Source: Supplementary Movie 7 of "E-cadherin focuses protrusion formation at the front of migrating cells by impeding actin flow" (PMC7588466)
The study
The authors film primordial germ cells (PGCs), which migrate singly using bleb-type protrusions in living zebrafish embryos, and test what the cell-cell adhesion protein E-cadherin does in their polarity and migration.

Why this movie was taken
It is one example from an experiment in which PGCs meet patches of altered somatic cells. One of 32 blastomeres was injected with a fluorescently tagged morpholino, here against e-cadherin, giving a clone of treated cells (green). The dark area is occupied by unlabelled wild-type somatic cells. PGCs express LifeAct-mCherry, which reports actin (magenta); the brighter magenta region corresponds to the cell front. Light-sheet microscopy at 7-9 h post fertilization, one frame per minute, z-step 2 µm. The file includes title cards and a segment labelled 'Non-processed video'; other segments may be processed, but this is unsure. A yellow arrow appears when and where the PGC of interest contacts green cells. Clock in minutes; scale bar 8 µm in the non-processed segment.

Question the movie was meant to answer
What happens to the actin distribution, polarity and migration direction of a polarized PGC around the time it contacts morpholino-treated cells?

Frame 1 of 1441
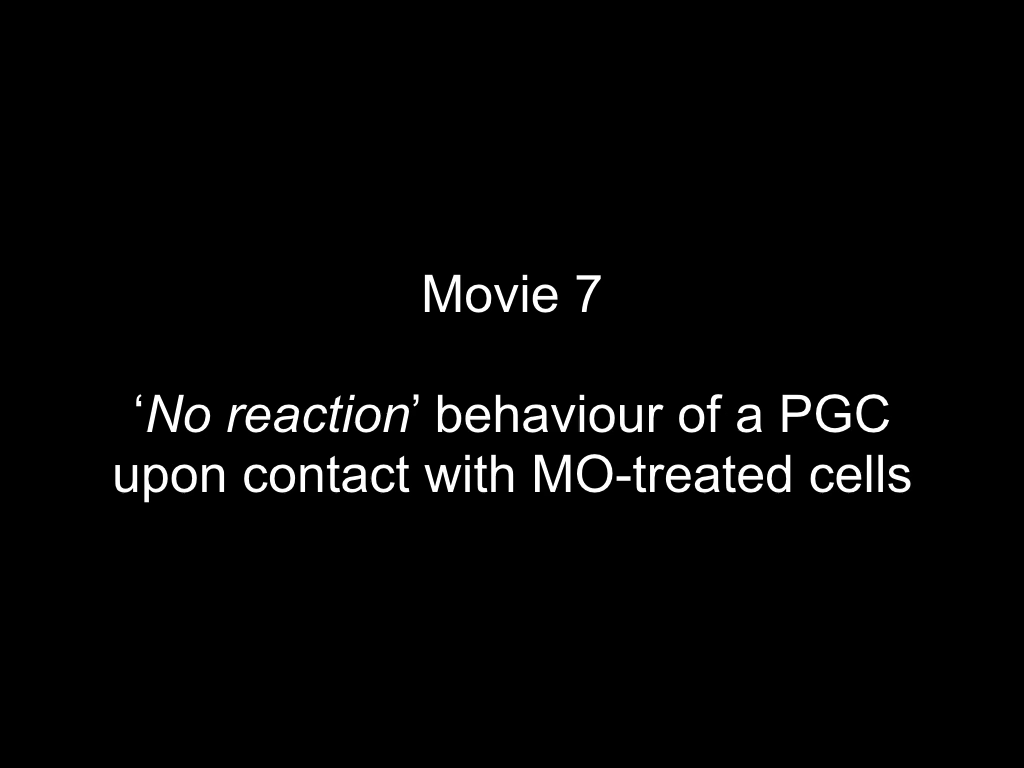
Zebrafish primordial germ cells travel singly through the gastrulating embryo, squeezing between somatic cells that serve as their substrate. In other work, a PGC moves when myosin contraction raises internal pressure and the membrane balloons forward as a bleb where its link to the cortex gives way. Actin enriched at the front, which LifeAct-mCherry reports here, flows rearward. E-cadherin couples that flow to neighbouring cells for traction, and it also limits how far the flow spreads, which keeps the front focused (PMC8260996). The chemokine Cxcl12a biases where the front forms.

The experiment tests whether E-cadherin on the neighbours also informs polarity. A clone descended from one injected blastomere carries the tagged e-cadherin morpholino and should have less E-cadherin, while the unlabelled somatic cells around it remain wild type. A PGC reaching the border therefore meets weaker grip on one side, which can skew actin flow so that blebs form away from the clone and the cell turns (PMC10110502). It could also lose its actin-rich front, or keep it and carry on.

No cell is visible yet, so the PGC's starting polarity cannot be judged. The title card gives the authors' classification, "No reaction", which predicts that front actin and heading will persist through contact; the coming frames must show whether they do.

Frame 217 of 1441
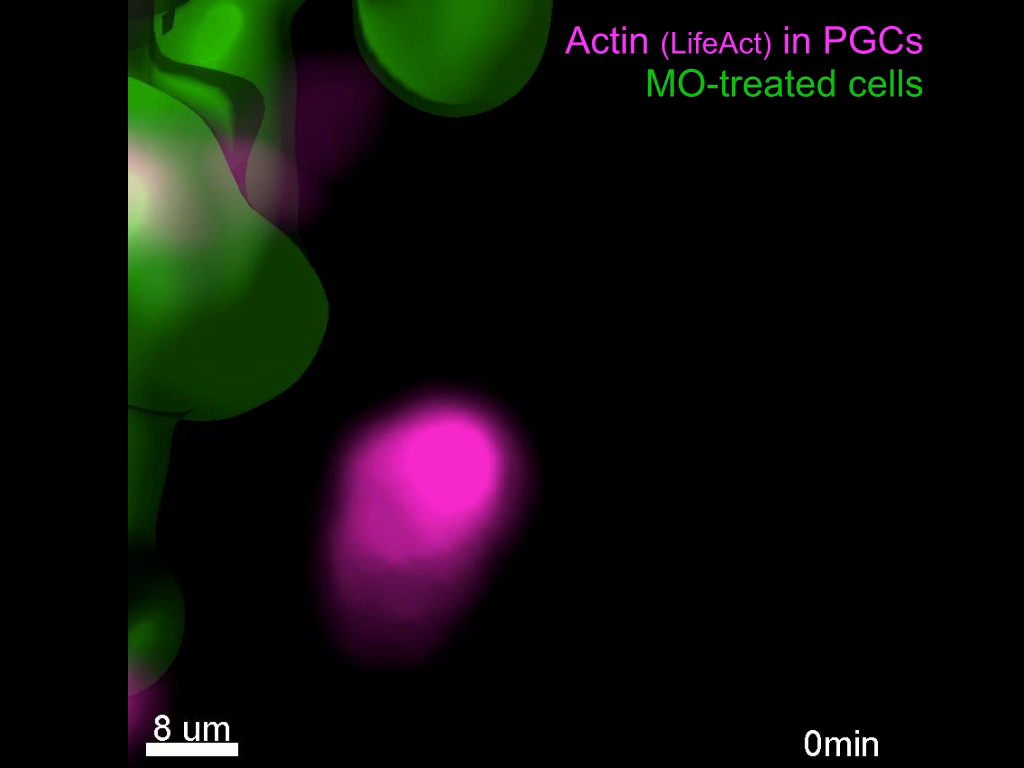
At the start, the PGC is already polarized. It is elongated, roughly 25 µm long, with LifeAct concentrated in a cap at one end and fading steadily toward the opposite end. The cap marks the presumptive front, where actin probably assembles just behind the blebbing membrane, while the dim end would be the trailing body. The clock stays at 0 min, so this is a single moment. It shows orientation but not yet movement or bleb growth.

The PGC is surrounded by unlabelled wild-type cells, which should give it normal E-cadherin grip. The nearest morpholino-treated cell lies to the side of its front, separated by a gap of several micrometres, and another lies farther off, roughly ahead. With no contact visible, this polarity serves as the baseline for judging any reaction. The clone's smooth outlines look like a rendered surface, so the exact moment of touch will be approximate. Fainter LifeAct signal near the treated cells probably belongs to other PGCs.

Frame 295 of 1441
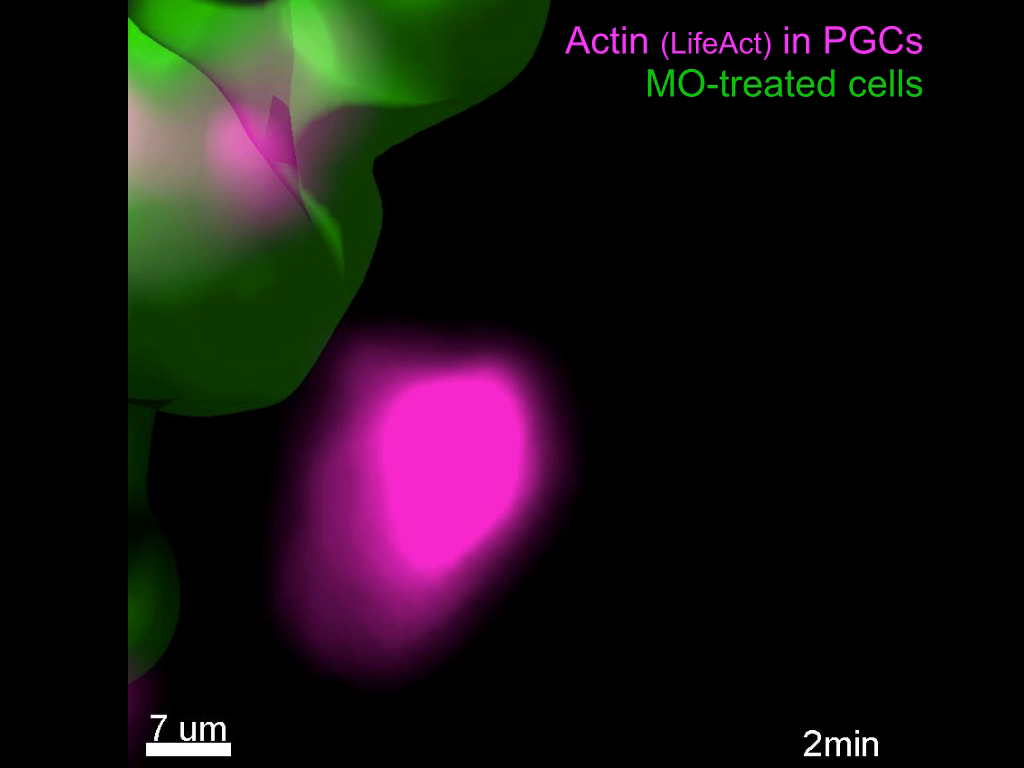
The PGC keeps its polarity and pushes its front forward as it nears the treated clone. Over two minutes the leading edge advances by about 5 µm while the trailing end does not follow and even appears about 2 µm farther back, so the cell is extending rather than yet carrying its whole body along. The strong LifeAct zone grows from a compact cap to about two-fifths of the cell, and the rear stays dim. This could reflect more actin assembly at the front, or filaments carried back by retrograde flow. However, other PGCs brighten over the same minutes, so part of the growth, and of the rearward spread of the outline, is probably stronger imaging signal, and saturation hides the zone's inner gradient.

By 2 min a dim shoulder has appeared on the front flank facing the nearest treated cell, narrowing the gap to roughly 2 µm. It may be a young bleb, which typically starts out actin-poor, though blur could contribute. No arrow marks contact yet, so this still describes behaviour before the encounter. The treated cells look larger and joined, but they hardly shift while their own signal brightens, so the PGC's protrusion probably closes most of the distance.

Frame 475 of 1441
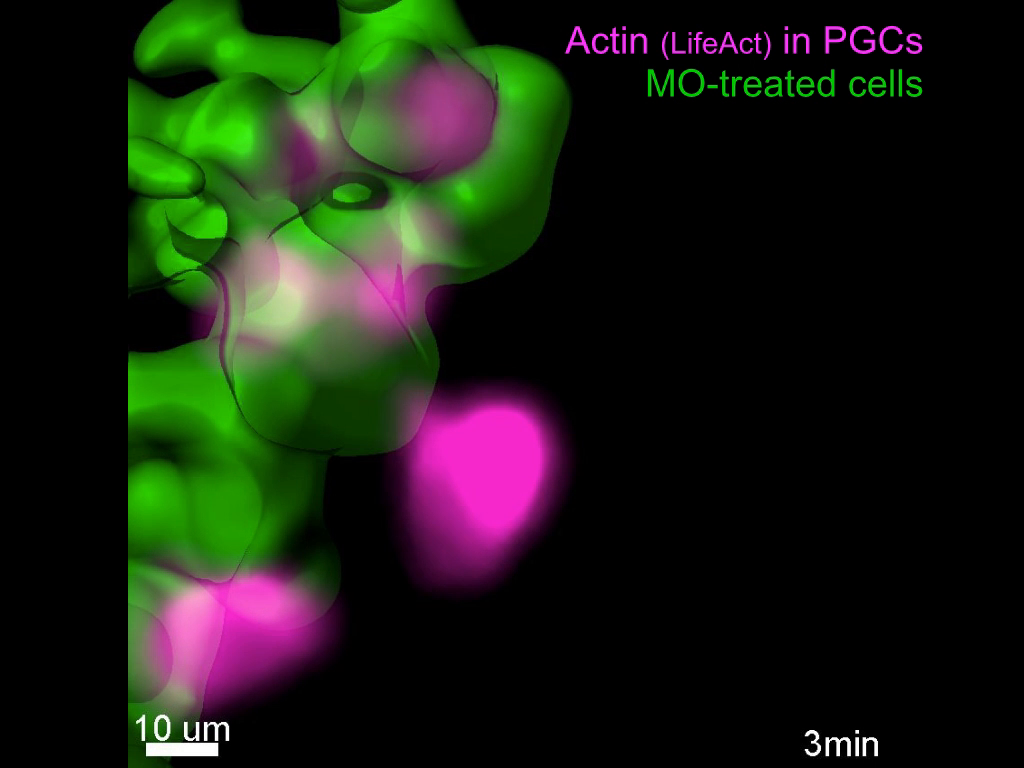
The PGC makes its first contact with the morpholino-treated clone at 3 min and is still polarized as it does so. The contact, marked by the authors, is at the front flank, where the shoulder now overlaps the edge of the nearest treated cell. LifeAct in that shoulder is stronger than at 2 min. Other PGCs also brighten, so this alone proves little, but the shoulder has lengthened and closed the last 2 µm or so of gap, which supports a real protrusion rather than blur. It may be a bleb gaining actin as its cortex reassembles. The strongest LifeAct remains in the front part beside the contact and the rear stays dim, so touching the clone has not yet displaced the main actin-rich zone.

The clock then holds at 3 min while the view widens, so the cell's smaller appearance is only zoom. This is the state at contact, and any loss of polarity or turn must come later. The wider view shows that the clone is an extensive patch, and the additional LifeAct signals are probably other PGCs within or beside it.

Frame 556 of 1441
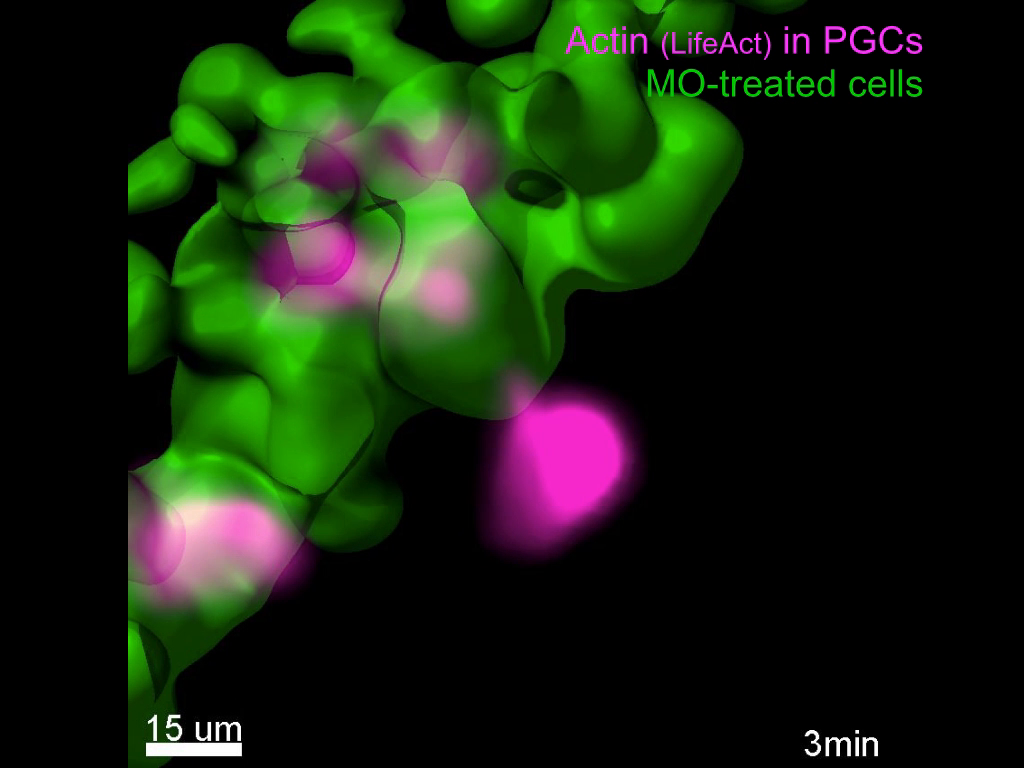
The PGC has not moved or changed its polarity: the clock stays at 3 min while the volume is turned, so every apparent shift comes from the viewing angle. The turn does test the contact. The PGC's narrow, dimmer shoulder still meets the edge of the treated cell from the new direction, which makes a true touch more likely than two cells merely overlapping at different depths. Blur and the rendered clone surface still leave a few micrometres of doubt.

The contact appears confined to that small part of the front, with most of the PGC, including its dim rear, still among wild-type cells. Those neighbours could therefore still supply most of its E-cadherin grip, so a first touch need not cost it much traction. The other LifeAct signals shift relative to the treated cells as the view turns, showing that they lie at different depths in or around the clone.

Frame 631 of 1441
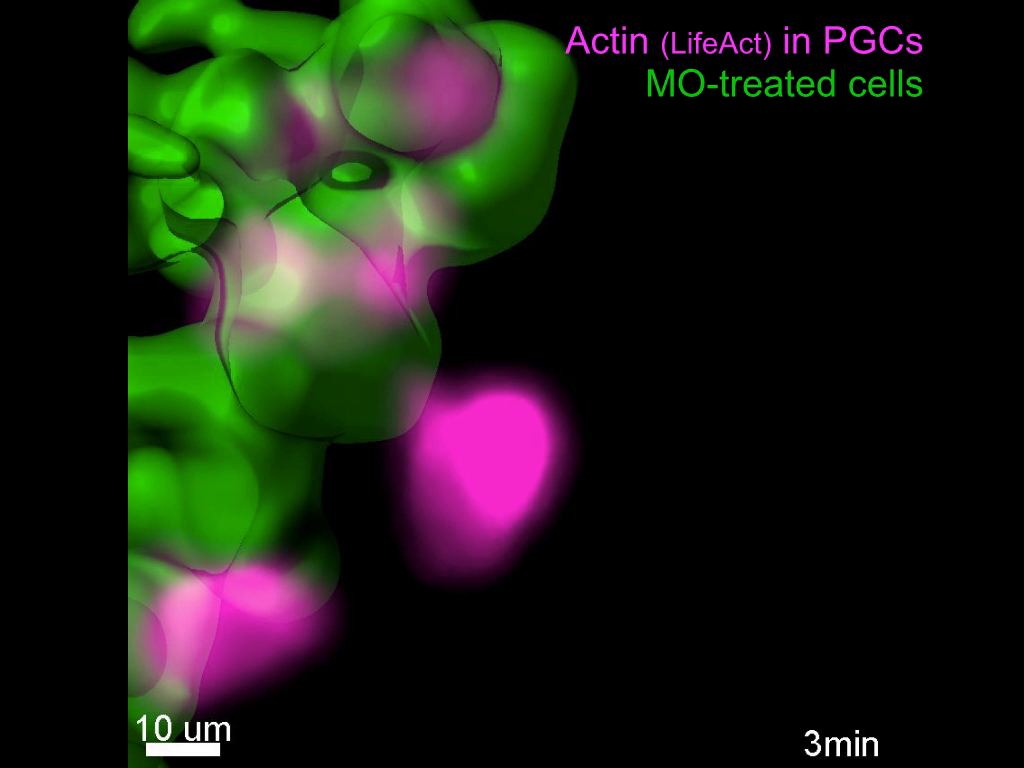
The PGC is still at the moment of first contact: the clock stays at 3 min while the volume is turned and enlarged, so neither it nor the clone has moved. Its dim front shoulder keeps overlapping the edge of the treated cell throughout the turn, which strengthens the case for a real touch, though only within the few micrometres of blur. From this angle too, the strongest LifeAct lies in the front part beside the contact and fades toward the rear, so the actin polarity is a property of the cell and not of one viewpoint.

A second LifeAct-positive cell, presumably another PGC, now projects partly beyond the clone's edge, suggesting that it sits at the border between treated and wild-type cells rather than deep inside. Whether the followed PGC keeps its front and heading can only be judged once time runs past 3 min.

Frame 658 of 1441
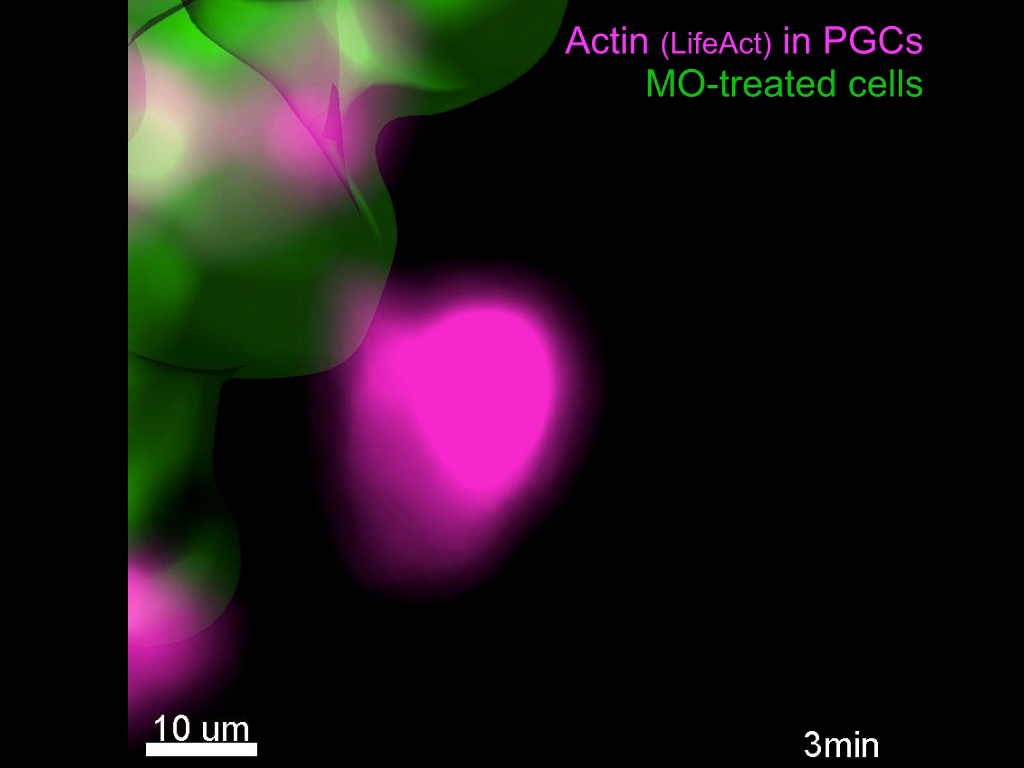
The PGC is still held at the instant of first contact, with the clock at 3 min. Its apparent growth is only magnification: against the enlarging scale bar it stays about 30 µm long and 25 µm wide including blur, so it has neither advanced nor extended.

The closer view shows how the PGC meets the clone. Only the dim LifeAct shoulder overlaps the treated cell, by roughly 5 µm at most, while the strongest LifeAct zone stops a few micrometres short of it and the rear remains dim. If that shoulder is a young bleb, the PGC is probably touching E-cadherin-poor cells with a protrusion that has little actin so far, while its main actin-rich front still borders wild-type neighbours. A contact this small might change the cell's overall traction very little, which would fit the authors' "No reaction" label, but a single time point cannot show the outcome.

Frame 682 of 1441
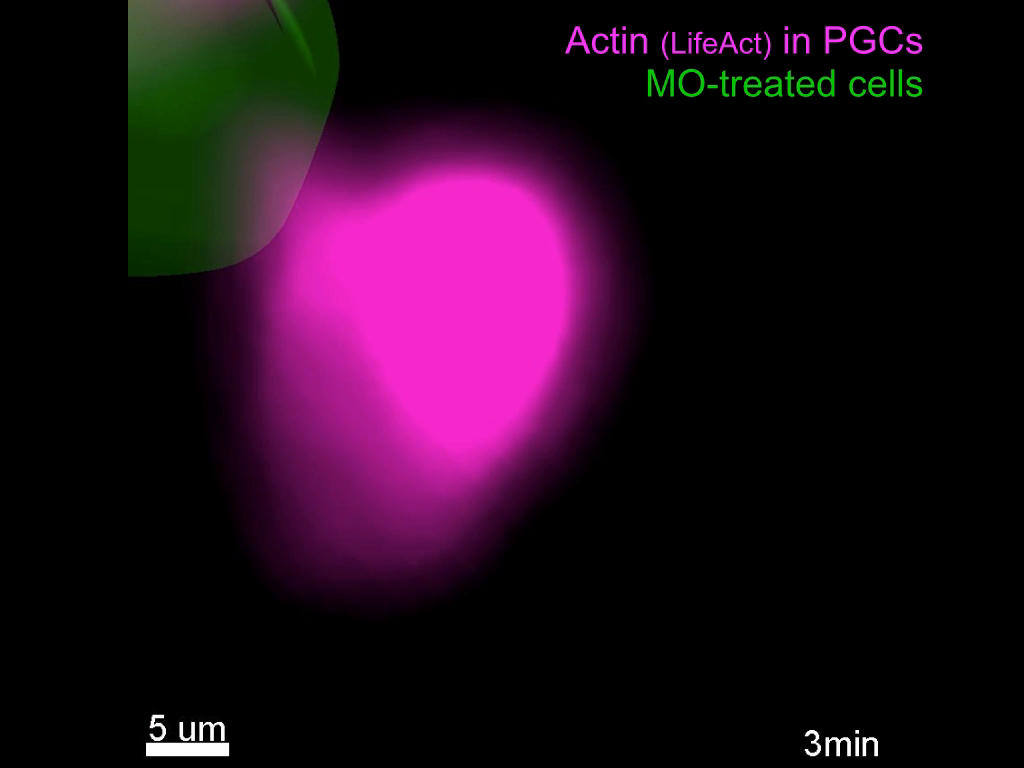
The PGC is still at the moment of first contact. The clock holds at 3 min and the cell grows only in step with the scale bar, so its length, its overlap with the treated cell and its actin pattern are unchanged.

The enlargement does refine how its polarity is arranged. The strongest LifeAct forms a wedge about 12 µm wide at the front that narrows toward the rear. It lies on the side away from the clone, while dimmer signal runs from the touching shoulder back along the clone-facing flank. The actin gradient is therefore oblique to the cell's long axis, at least from this angle. That tilt might mean the PGC's main front was already directed past the clone rather than into it, with the shoulder as a side protrusion. It cannot be read as a response to contact, since no time has passed for one to develop.

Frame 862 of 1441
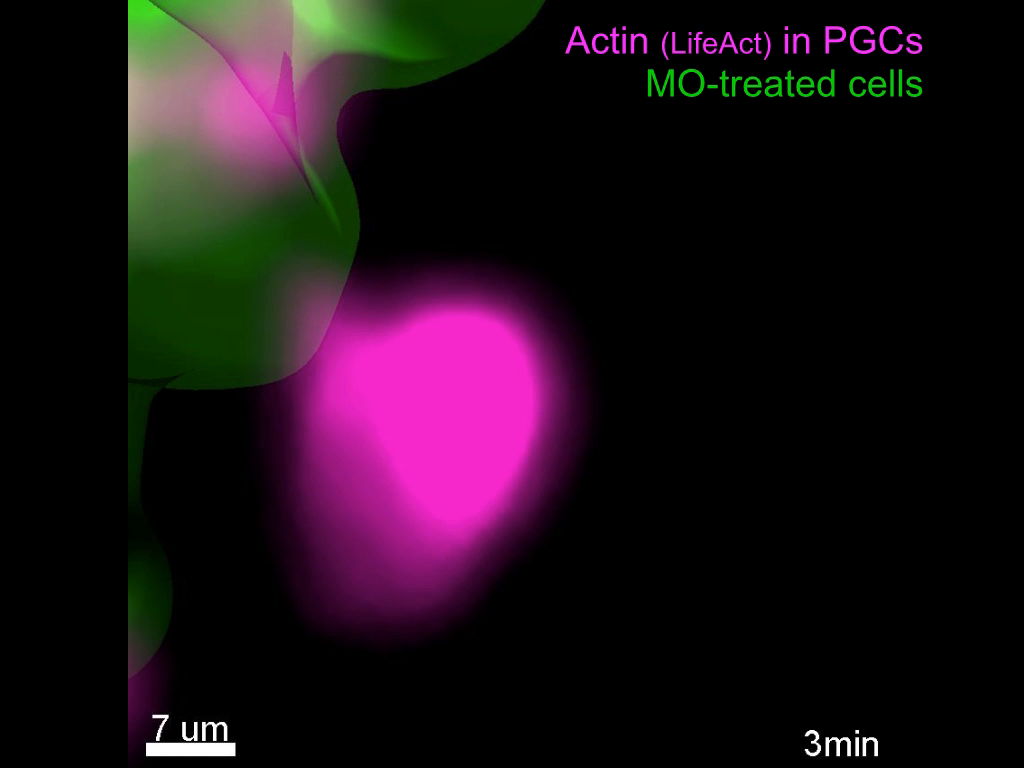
The PGC is still held at first contact. The clock stays at 3 min and only the magnification changes, so its shape, its actin-rich wedge and its small overlap with the treated cell are the same as before. This tells us nothing yet about whether reduced E-cadherin on a neighbour disturbs polarity.

The wider view does show what the PGC would meet next. Another lobe of the clone reaches across its apparent path, roughly 15-20 µm beyond the actin-rich front, with unlabelled wild-type cells filling the gap. My suggestion that the main front points past the clone therefore holds only for the touching cell. If the PGC kept this heading, it could run into more treated cells, unless that lobe lies at a different depth. For now, wild-type cells probably still border most of its front and could supply grip there.

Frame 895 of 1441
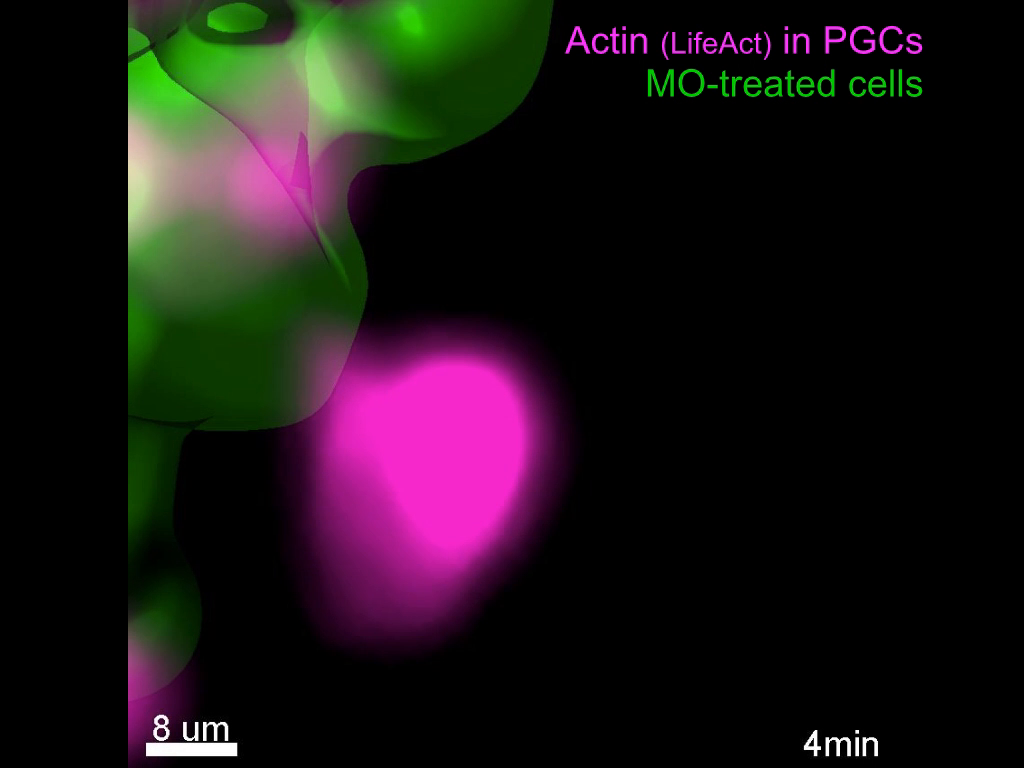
The PGC shows no response to contact yet, but this is weak evidence that it tolerates the treated neighbour. The clock has just reached 4 min, while the PGC's actin-rich wedge, dim rear and small shoulder overlapping the treated cell all match the 3 min state once the slight zoom-out and shift of view are discounted.

The clone's folds and outline, and the LifeAct signal from the presumed second PGC, are also unchanged. In the first minutes both the PGC and the clone moved visibly, so such complete stillness across a living gastrula is unlikely. The view is probably still showing the 3 min volume, with the clock label changing first.

Whether the PGC keeps its front therefore stays open. A loss of polarity would appear as the strong LifeAct zone dimming or spreading evenly, and a turn as a new actin-rich zone elsewhere; neither is visible.

